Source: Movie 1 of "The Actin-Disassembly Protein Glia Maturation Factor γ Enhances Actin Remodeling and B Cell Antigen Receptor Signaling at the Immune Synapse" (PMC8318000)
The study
The authors use siRNA to lower the actin-disassembly protein GMFγ in human B cell lines, place the cells on surfaces or cells bearing ligands for the B cell antigen receptor, and test what GMFγ does in actin remodelling and receptor signalling.

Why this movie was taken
It is the control for a comparison with GMFγ siRNA cells. It shows a Raji D1.3 B cell given non-targeting siRNA and F-tractin-GFP, which binds filamentous actin (grey; brighter means more F-actin probe near the glass). The cell was put on a coverslip coated with anti-human IgM and left to spread for 5 min; the contact site with the glass was then imaged by TIRF. Single panel, one frame every 2 s for 15 min; the printed clock (min:s) runs from the start of imaging. The scale bar is probably 5 µm, as in the related figure, but its length is not stated for the movie. The identification as the control rests on the file number; the GMFγ siRNA movie has the same format.

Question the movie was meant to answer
How does F-actin at the edge of the contact site behave over time in a control cell, and do distinct actin structures move, in which direction and how fast?

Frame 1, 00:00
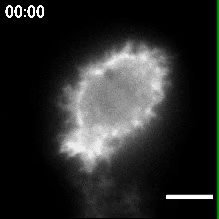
This Raji B cell is reading immobilised anti-IgM through its B cell antigen receptors. In B cells generally, receptor signalling activates Arp2/3, which nucleates branched actin that pushes the membrane outward over the antigen surface, while actin is cleared from the centre. Retrograde flow and myosin-driven contraction then help carry receptor microclusters inward. Continued spreading needs old branches taken apart so that actin can be reused; GMF-family proteins promote this by severing branch junctions at Arp2/3. This control cell, which should retain GMFγ, sets the baseline for how fast edge actin turns over and moves.

After 5 minutes of spreading, the cell has already sorted its actin into a peripheral network around an actin-poorer centre. F-tractin marks a dense rim, strongest in a broad lobe at one end, probably a site of concentrated assembly or folded membrane. The rim continues outward into short spikes and ruffled, fainter fringes, so the edge probably mixes filopodia-like bundles with lamellipodial sheets. The central signal is diffuse, consistent with sparse cortical filaments plus unbound probe. The contact is elongated, roughly 15 by 8 µm if the bar is 5 µm, so spreading is uneven. The faint signal beyond the lobe may be a weakly expressing neighbour. One frame cannot show direction or speed of actin movement.

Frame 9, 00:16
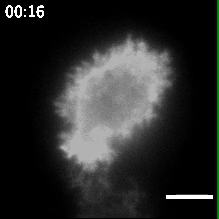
The cell is still pushing its edge outward, faster in some sectors than others. Along the upper and left margins, new actin-rich spikes and the sheet between them advance past the old rim over successive frames. They gain roughly 0.5–1 µm in 16 s if the bar is 5 µm, while the tip of the dense lobe barely moves. Arp2/3-driven branching probably powers the sheets, with bundled filaments stiffening the spikes, although F-tractin cannot distinguish nucleators.

The F-actin band also thickens, reaching further into the actin-poorer centre, most clearly on its upper side, while its inner boundary on the left holds nearly still. This could be actin swept inward by retrograde flow, or new assembly behind the edge; no single structure can yet be followed inward to give a speed. The brightest areas now share one flat grey level, so display clipping probably hides the rim's bright puncta, and their loss is not evidence of disassembly.

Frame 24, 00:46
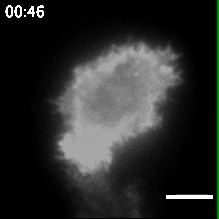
The cell is now remodelling its edge sector by sector instead of spreading everywhere. The upper-right margin pushes outward by up to about 1 µm in 30 s (if the bar is 5 µm), and the lower-right edge advances less, while spikes along the upper-left margin shorten and that edge smooths.

Actin there turns over within seconds. Tall spikes at the upper-left edge give way by about 00:32 to a dense sheet, whose actin then appears as a band farther in as the edge draws back. That fits inward flow, though local assembly and loss could look similar. A dense patch on the right disperses by about 00:32, and another forms lower right near 00:40 and fades. The upper band thins overall and the actin-poor centre reaches outward, so the earlier inward thickening was transient.

Local disassembly, probably including GMFγ-aided debranching, may free actin for new sites. The lobe stays dense, but its clipped grey level hides internal turnover.

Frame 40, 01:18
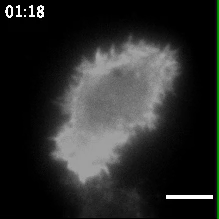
The cell now shifts its protrusion to the lobe that had been nearly stationary. The lobe's tip advances about 1 µm (if the bar is 5 µm), mostly by about 01:02–01:08, and narrows to a point. Its right flank then fans out. F-tractin also falls below the clipping level along the lobe's inner side, so this dense actin store is probably being thinned and redistributed, with disassembly and outward assembly both possible.

Along the upper margin, a dense arc of actin builds by about 00:56. It then lies parallel to and behind a fainter, spiky fringe, suggesting a lamellipodial zone backed by compacted or bundled filaments. In other B cells, contractile arcs form there and sweep inward, although they are sparse on anti-IgM without an integrin ligand (PMC9142150). Here the arc itself stays roughly in place. At the upper shoulder beside it, however, F-actin slips inward about 0.9 µm between 00:50 and 01:16, close to 2 µm/min, while the edge there advances slightly. Actin moving back as the edge holds or advances is what retrograde flow predicts.

New spikes rise about 1 µm from the smoothed upper-left edge after about 01:08, while the lower-right edge withdraws slightly. The actin-poor centre becomes more uniform and sharply bounded.

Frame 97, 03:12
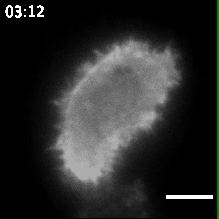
The cell is dismantling or redistributing its large actin store and settling toward a more even rim. In the lobe, the actin-poor centre extends about 2–3 µm toward the tip (if the bar is 5 µm), mainly between 01:56 and 02:34, leaving dense actin at a now blunter tip. The lobe's outer left corner draws in, while the notch above it fills, smoothing the outline with little net spreading. Bleaching could lower the signal, but not explain this redistribution. Disassembly, probably including GMFγ-aided debranching, may be outpacing assembly inside the lobe.

The upper-left margin builds a thick actin band by 01:36, then loses most of it. By 03:12, a thin, continuous arc borders the centre there, with a faint, spiky fringe outside, which strengthens the lamella-like arc reading. Meanwhile the F-actin texture behind the edge moves steadily inward in most places where the edge stands still, typically at about 1.4 µm/min, and near 1.8 µm/min at the upper shoulder and right end. A static outline with actin passing back beneath it shows retrograde flow: assembly at the edge is matched by inward movement and by loss before the centre. A small actin-poor spot recurs behind the upper band, perhaps an organelle or locally lifted membrane.

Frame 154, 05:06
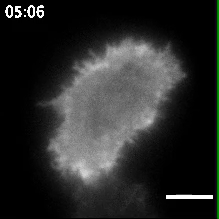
The cell finishes breaking up the lobe's dense actin store and then rebuilds protrusions around it. The clipped mass shrinks by about 03:32 and is gone by 03:50, leaving separate F-actin patches that shift along the lobe's edge. Bleaching may help lift the clipping, but cannot explain the new patches. From about 04:28, the lobe's left flank fans out by roughly 1 µm (if the bar is 5 µm), while its tip barely advances. Actin freed from the store could feed this, probably with GMFγ-aided debranching, though no filaments are traced from one site to the other.

Before that flank protrudes, its F-actin band slides inward about 0.8 µm between 03:30 and 04:22, near 1 µm/min, although the edge hardly moves. At the upper shoulder, F-actin travels about 1.5 µm inward from 03:06 to 03:46, at a little over 2 µm/min, again behind a nearly fixed edge. Retrograde flow therefore continues, at speeds that differ between sectors.

On the left margin, a spike regrows from about the same site and reaches roughly 2 µm, suggesting a persistent bundle-forming site; the edge between it and the lobe becomes a notch. The thin upper-left arc fragments and is replaced by an uneven band behind new spikes, with little inward movement there. The earlier settling toward an even rim was therefore temporary.

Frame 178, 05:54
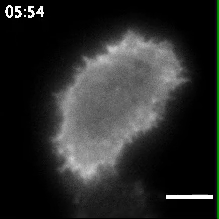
The cell is swapping one long spike for a broader rim, again with little net spreading. The left spike withdraws by nearly 2 µm within about 16 s (if the bar is 5 µm), through disassembly or by being pulled back or lifted off the glass. The notch beside it then fills, while the lobe's left flank draws in slightly. That F-actin border narrows, leaving a larger, more sharply bounded actin-poor centre.

At the right end, dense F-actin patches appear well behind the edge by 05:14 and give way to a continuous arc by about 05:22, with a fainter spiky fringe outside. This suggests a lamellipodium backed by compacted filaments. The arc holds roughly in place instead of sweeping inward, so inward flow may be balanced by local turnover; no flow speed can be read. The upper and lower-right edges gain about 0.5–1 µm, and a bright patch at the upper shoulder near 05:38 quickly dims. Such brief patches fit fast turnover, probably GMFγ-assisted.

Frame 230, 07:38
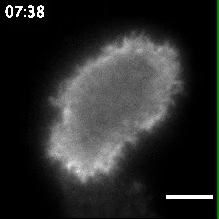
The cell keeps rebuilding the actin at its edge while its contact widens only slowly, by about 5% over this interval, so local assembly and loss nearly balance. The lobe's tip stays in place, yet its dense F-actin patches are replaced repeatedly, merging into a fairly continuous rim near 07:20 and separating again by 07:38.

Protrusion is most evident on the lobe's left flank, where a faint fringe spreads after 07:04 and fills into a dense sheet by 07:38, roughly 0.5–1 µm farther out (if the bar is 5 µm). Branched assembly probably drives it. The edge just above stays back, forming a notch with a compact F-actin patch, perhaps actin compacted where the edge did not advance.

A left-margin spike re-forms near its earlier site by 06:46 and persists in altered shape, strengthening the idea of a favoured bundle-forming site. The long right-hand spike shortens. Behind the edge, F-actin moves inward at roughly 1.3 µm/min overall and 1.4–1.9 µm/min at the upper shoulder, the right end and the left side near the lobe, even where the edge is still. The lobe's tip shows no consistent direction. The slow widening therefore conceals continuous assembly at the edge and retrograde flow behind it.

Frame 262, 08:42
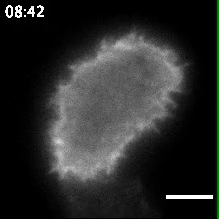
The cell is converting its broad, dense actin sheets into a narrower rim as its contact spreads a little further, by about 5%. F-tractin falls across the lobe's left flank from about 08:00, and the actin-poor centre extends toward the tip. At the right end, the wide band becomes a thin arc close to the edge. Disassembly behind the edge probably outpaces assembly there, with GMFγ-aided debranching a likely contributor; bleaching alone would not narrow the bands.

On the lobe's left flank, a pointed protrusion forms by 08:10 and persists to 08:20. It then withdraws, leaving a compact F-actin patch that lies perhaps 0.3–0.5 µm farther in by 08:42 (if the bar is 5 µm). Because the edge retreats with it, this could be bundle retraction or filament compaction instead of flow. Where the edge holds still, especially at the right end and lower right, F-actin does move inward, at about 1.5–2 µm/min; the upper-left margin shows no consistent direction. Meanwhile the lobe's lower-left corner pushes out by up to 1 µm, squaring the tip. The left-margin spike persists until at least 08:32 before fading into a fringe.

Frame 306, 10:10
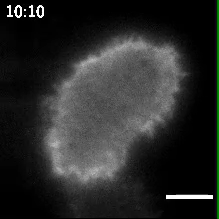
The cell keeps recycling its edge actin as its contact widens by several percent more, building a patch or band in one sector while clearing another. The compact F-actin patch left by the withdrawn protrusion on the lobe's left flank disperses by 08:56. A different patch stands there by 10:10, with the edge roughly 0.5 µm farther out (if the bar is 5 µm). The patch was therefore transient, which favours local turnover over sustained inward transport at that site.

At the lobe's tip, dense patches form and merge from 09:12 to 09:56. The right flank meanwhile bulges out by about 0.5 µm, yet its bright rim thins, leaving a sharper notch where it meets the body. Disassembly, probably GMFγ-aided in part, may be catching up with assembly there.

The upper shoulder's band thickens by 09:26, then narrows to a smooth arc close to the edge by 09:56 as its spikes retract. At the right end the thin arc broadens again, and the notch just below it fills in. Near 08:42, F-actin between the shoulder and right end leaves the rim and moves inward, continuing to about 09:00 at close to 2 µm/min while the edge stays put. Inward movement remains clear in that region, but the lobe and lower-right edge now show no consistent direction.

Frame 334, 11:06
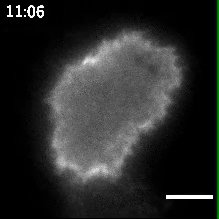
The cell is drawing in its edge at the lobe while protruding on either side of a pinned point along the upper margin. The patch on the lobe's left flank extends into a point by 10:38, then the edge pulls back about 0.7 µm by 10:56 (if the bar is 5 µm). The tip becomes scalloped from about 10:48, with dense F-actin lining its indentation and short projections beside it. This could be filament compaction as membrane withdraws or local new assembly; with myosin unlabelled, contraction remains a guess.

Spikes along the upper-left margin shorten after 10:38. The edge then bulges outward on both sides of a compact, brightening patch that scarcely advances. This repeats the earlier pairing of dense actin with a stalled edge, perhaps held by adhesion or tension.

The lobe's right-flank band narrows to a thin rim and the notch above it partly fills, consistent with continuing disassembly and reassembly. The bright patches form or move with the edge, so they are poor markers of flow. In the few stretches where the edge holds still, the finer actin texture behind it mostly slips inward, at about 1 µm/min.

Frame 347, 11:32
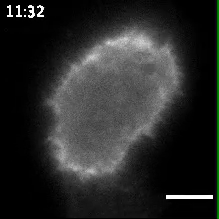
The cell is evening out its contours: sectors that had lagged catch up, while total spreading hardly changes. The lobe's indented tip fills to a rounded edge by about 11:24, and the dense F-actin that lined the indentation breaks into smaller patches. Local branched assembly probably fills the gap, although membrane relaxing outward could also contribute.

On the upper-left margin, the compact patch at the pinned point spreads into a band along the edge by 11:14. The edge there advances perhaps 0.3–0.5 µm (if the bar is 5 µm), so the hold was brief. A looser patch re-forms nearby by 11:28. The upper shoulder brightens abruptly at 11:32, but a diffuse glow outside the cell doubles at the same moment, so this is probably out-of-focus light from something above or beside the shoulder, not a burst of actin assembly.

At the right end, a pointed, actin-rich projection peaks near 11:14 and then merges into a smoother band as the notch above it fills. The left-margin spike regrows by 11:20 at its favoured site. These visible reshapings run mainly along or outward from the edge. Beneath them, where the edge is still enough to judge, fine F-actin texture continues to drift inward at just under 1 µm/min.

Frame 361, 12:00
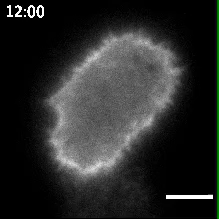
The cell keeps a continuous actin rim at its upper shoulder while a bright body passes close outside it. The glow there strengthens to 11:40 and resolves by 11:46 into a rounded object about 3 µm across (if the bar is 5 µm) just beyond the rim. It then becomes brighter than any actin in the cell, flashes at 11:48 and 11:52 with dimmer moments between, and has almost gone by 12:00. The rim lies unbroken beneath it throughout. This flicker is too fast for actin assembly and suggests a loosely held or floating F-tractin-bearing fragment moving in and out of the thin TIRF layer; a bleb of this cell is possible but less likely. The brightened shoulder of a few frames ago was therefore probably its stray light.

The lobe's right-hand notch straightens as a thin F-actin rim crosses it. On the left, the favoured spike broadens into a corner and the notch below becomes a smooth, actin-lined concave arc, suggesting edge tension between two held points. Paired actin-poor spots behind the shoulder stay nearly in place, even as F-actin along parts of the upper-left margin and lobe flank moves inward at about 1–1.5 µm/min. The spots are thus not carried by the flow.

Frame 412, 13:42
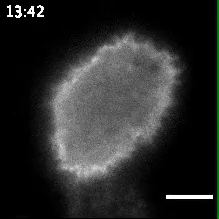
The cell closes the left-hand notch while opening a new one on the lower right, again with little net spreading. The indentation becomes shallower by 12:16 and is replaced by a continuous, nearly straight F-actin rim by 13:42. A dense patch at its lower end, on the lobe's left flank at 13:08 and 13:24, spreads along the edge by 13:42, suggesting assembly between the former held points, though relaxing tension could also help. On the lower right, the edge bulges roughly 1 µm (if the bar is 5 µm) beside a point that lags, forming the new notch.

Dense F-actin recurs at the upper-left pinned site while the shoulder beside it draws in by up to about 1 µm. Its position shifts no more than about 0.4 µm inward, with the retreating edge, so persistent adhesion or tension is plausible there. Along the left margin and the lobe's left flank, by contrast, F-actin texture moves inward at about 1.2–1.5 µm/min behind a still edge, so retrograde flow persists in some sectors while others stall.

The paired actin-poor spots persist nearly in place behind the shoulder, probably marking organelles or lifted membrane.

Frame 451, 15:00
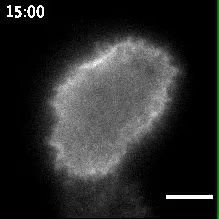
The cell ends the recording still remodelling its edge, and along the upper-left margin it draws membrane in behind a consolidating actin arc. The dense patch at the pinned site brightens at 13:56, spreads along the edge by 14:20, and becomes a thin, straight arc by 14:34. By 15:00 the arc is slightly concave, with the edge up to about 0.7 µm farther in (if the bar is 5 µm) and a faint haze outside. This suggests filament compaction or bundling under tension, possibly myosin-driven, although new assembly could contribute. Because arc and edge move together, this is not clear retrograde flow.

On the lower right, the new notch fills by about 14:08 into a smoother rim, then a shallow concavity. The left-hand notch reopens from about 14:20 as the lobe's left flank protrudes below it, so its closure was temporary.

The contact shrinks slightly, by about 3%. F-actin behind still stretches of edge continues to move inward, at about 0.7 µm/min, slower than the roughly 1.4 µm/min of the second and third minutes. Fading signal may add to this apparent slowing, but control-cell actin clearly still turns over within seconds to tens of seconds as it flows back from the edge.

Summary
In B cells generally, antigen receptor signalling drives Arp2/3-branched actin that spreads the membrane, while disassembly, helped by GMF proteins, recycles filaments. This control cell starts with an F-actin rim, an actin-poorer centre and a dense lobe (00:00). Its contact grows by about a fifth to a quarter by 01:18 and then pauses. From about 05:00 to 10:10 it widens slowly by a similar amount, and it shrinks by roughly a tenth by 15:00.

The cell dismantles the lobe's dense actin by about 03:50, then rebuilds patches and protrusions around it. Edge sectors keep alternating between spikes, broad sheets, thin arcs and notches. The broad sheets narrow around 08:00–08:42. The bright rounded body beside the upper shoulder at 11:46–11:52 flickers too fast to be actin assembly and is probably a passing fragment. By 15:00 a bright, slightly concave arc lines the retracting upper-left edge. Throughout, F-actin flows back from the edge, so assembly at the rim is nearly matched by inward movement and loss. GMFγ's contribution is inferred, and bleaching limits brightness comparisons over time.

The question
Edge actin in this control cell changes within seconds to tens of seconds, and distinct F-actin structures move inward. Followed through every 2 s frame where the edge was nearly still, the texture in the outer 2 µm moved inward about five times as often as outward, at a median near 1 µm/min if the bar is 5 µm. Flow is clearest at the upper shoulder and right end, at about 1.3–1.7 µm/min; single structures there reach about 2 µm/min (about 1.5 µm inward at 03:06–03:46, 0.9 µm at 08:34–09:00). On the lobe's left flank a band moves inward near 1 µm/min (03:30–04:22). The lobe's tip shows no clear direction. Flow appears to slow from about 1.4 µm/min (01:18–03:12) to 0.7 µm/min (13:42–15:00). It fades within a few micrometres of the edge; nothing was seen sweeping to the centre.

Some movements are not flow: sheets and spikes advance 0.5–1 µm in 16 s, a spike withdraws nearly 2 µm (before 05:54), and the final arc moves with its edge. The speeds lie at or below the roughly 2.5 µm/min reported for peripheral actin in control A20 B cells (PMC6591008). Measured the same way, the GMFγ siRNA movie shows a weaker inward bias and a lower median, about 0.6 µm/min. With one cell each, that is only suggestive.

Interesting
The left-margin spike recurs at nearly one place (03:12, 07:38, 11:32, a remnant at 15:00). This may mark a lasting bundle-forming or adhesive site. I am fairly sure of the recurrence, unsure of the cause. Imaging fascin, formins or integrin with F-tractin, or inhibiting formins, would test it.

Dense actin on the upper-left margin repeatedly sits where the edge stalls, from about 10:56, and ends as the concave arc at 15:00. It could be an anchored, contractile structure. My confidence in the pairing is moderate; in contraction, low. Labelled myosin IIA and paxillin, traction microscopy, or para-nitroblebbistatin would separate tension from local assembly.

Paired actin-poor spots behind the upper shoulder stay nearly in place from about 08:30 to 15:00 while nearby actin flows inward. They may be organelles or lifted membrane, perhaps sites of vesicle traffic. Persistence is fairly clear, identity unknown. Membrane dye or interference reflection would reveal lifting; lysosome and centrosome markers would test for organelles.

